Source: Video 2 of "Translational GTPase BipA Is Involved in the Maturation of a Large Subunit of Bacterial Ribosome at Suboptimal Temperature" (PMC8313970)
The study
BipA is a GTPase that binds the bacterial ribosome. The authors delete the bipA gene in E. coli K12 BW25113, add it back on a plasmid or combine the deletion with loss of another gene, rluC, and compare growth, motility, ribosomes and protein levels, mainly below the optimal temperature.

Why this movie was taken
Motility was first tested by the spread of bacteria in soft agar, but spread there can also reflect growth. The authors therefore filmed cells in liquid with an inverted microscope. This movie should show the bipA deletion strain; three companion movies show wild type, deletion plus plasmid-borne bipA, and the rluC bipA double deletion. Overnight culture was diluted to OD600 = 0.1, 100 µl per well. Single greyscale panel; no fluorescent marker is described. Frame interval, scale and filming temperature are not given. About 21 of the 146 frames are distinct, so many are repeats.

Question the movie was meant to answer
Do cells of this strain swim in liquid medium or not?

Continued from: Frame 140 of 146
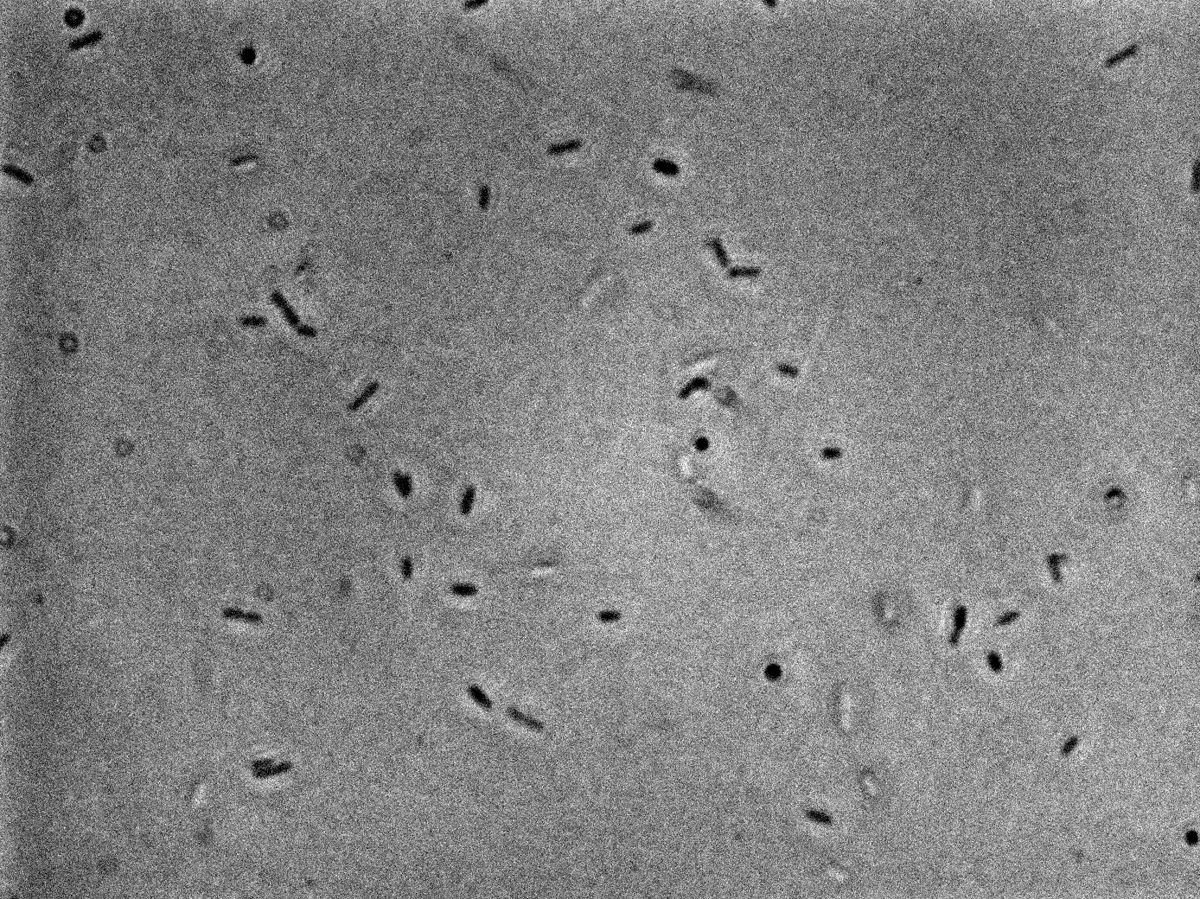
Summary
E. coli swims when proton-driven motors turn several flagella as a bundle. Building them demands sustained protein synthesis, so loss of a ribosome-binding GTPase such as BipA could affect motility. In this culture, presumed to lack BipA, most rods gained little distance from frame 1 to 146. Many of these pivoted or tilted, as thermal motion or a tether would allow. A minority, about nine of some fifty followed, moved persistently in small, fairly even steps, and the four clearest travellers covered roughly six to twelve body lengths by frame 140. Most travelled within about ten degrees of their own long axis, whereas the small shifts of the other cells were only weakly aligned with the body. Two rods near the right edge converged by frame 105 and passed each other by 126. A lower-left rod ran, stopped and pivoted, then left the field with its former rear end leading. No smooth flow across the field accounts for these courses: the best simple swirl or strain explains only about 40% of the motion, and cells beside the travellers stay put.

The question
Yes for a minority, which swims persistently, best seen across frames 1, 42, 84, 105 and 140. Travel along the body axis, the opposed passage of the right-edge pair (84–140) and the lower-left rod's reversal (56–105) are the strongest evidence, and I hold it with fairly high confidence. Most cells do not visibly swim, but adhesion could hide working motors. In the companion film of wild type, cells also split into still ones and axis-aligned travellers, and the travellers' median step per new image is nearly the same (about 0.3 body lengths in both). The share of travellers is lower here, about 9 of 49 against 12 of 35, and is 11 of 30 with bipA on a plasmid and 13 of 25 in the double deletion. With one field per strain the difference from wild type could be chance (p about 0.13). So the films show that cells without BipA can swim, with no sign of slower swimming if the films share one frame interval; fewer may do so. Other work reports decreased flagellar motility of bipA-deleted E. coli at 20 °C (PMC12013901), but the temperature here is not given.

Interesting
First, travellers and non-travellers coexist, sometimes side by side: at frame 84 a moving rod passes a short cell that only pivots. This could reflect uneven flagellar expression or surface attachment. The difference is clear, its cause is not. Flagellar staining plus a fliC reporter would test it, with a motor-dead motA strain as a control for flow.

Second, most travellers bend clockwise in this view, including the upper left rod and both right-edge rods, although one lower rod bends the other way; most wild-type travellers bend clockwise too. E. coli is known to circle near solid surfaces, clockwise on a no-slip wall and the other way where the wall slips fully (PMC4438609). The viewing side and any mirroring are not stated, so the sense of rotation cannot be interpreted, and my confidence that a nearby surface is the cause is moderate. Tracking at known heights above the glass would test it.

Third, a short rod that wobbled in from the left met a stationary long cell, ended at its tip by frame 126 and swung there like a hinge to 140. As it came from elsewhere, this is not an unfinished division; pole-to-pole or pole-to-glass adhesion is plausible, with moderate confidence. Some cells also look round and fixed, probably standing on one pole, but the rings and the darkest corner dot are marks in the optics and should not be counted. Focal stacks and adhesin mutants would test the adhesion.

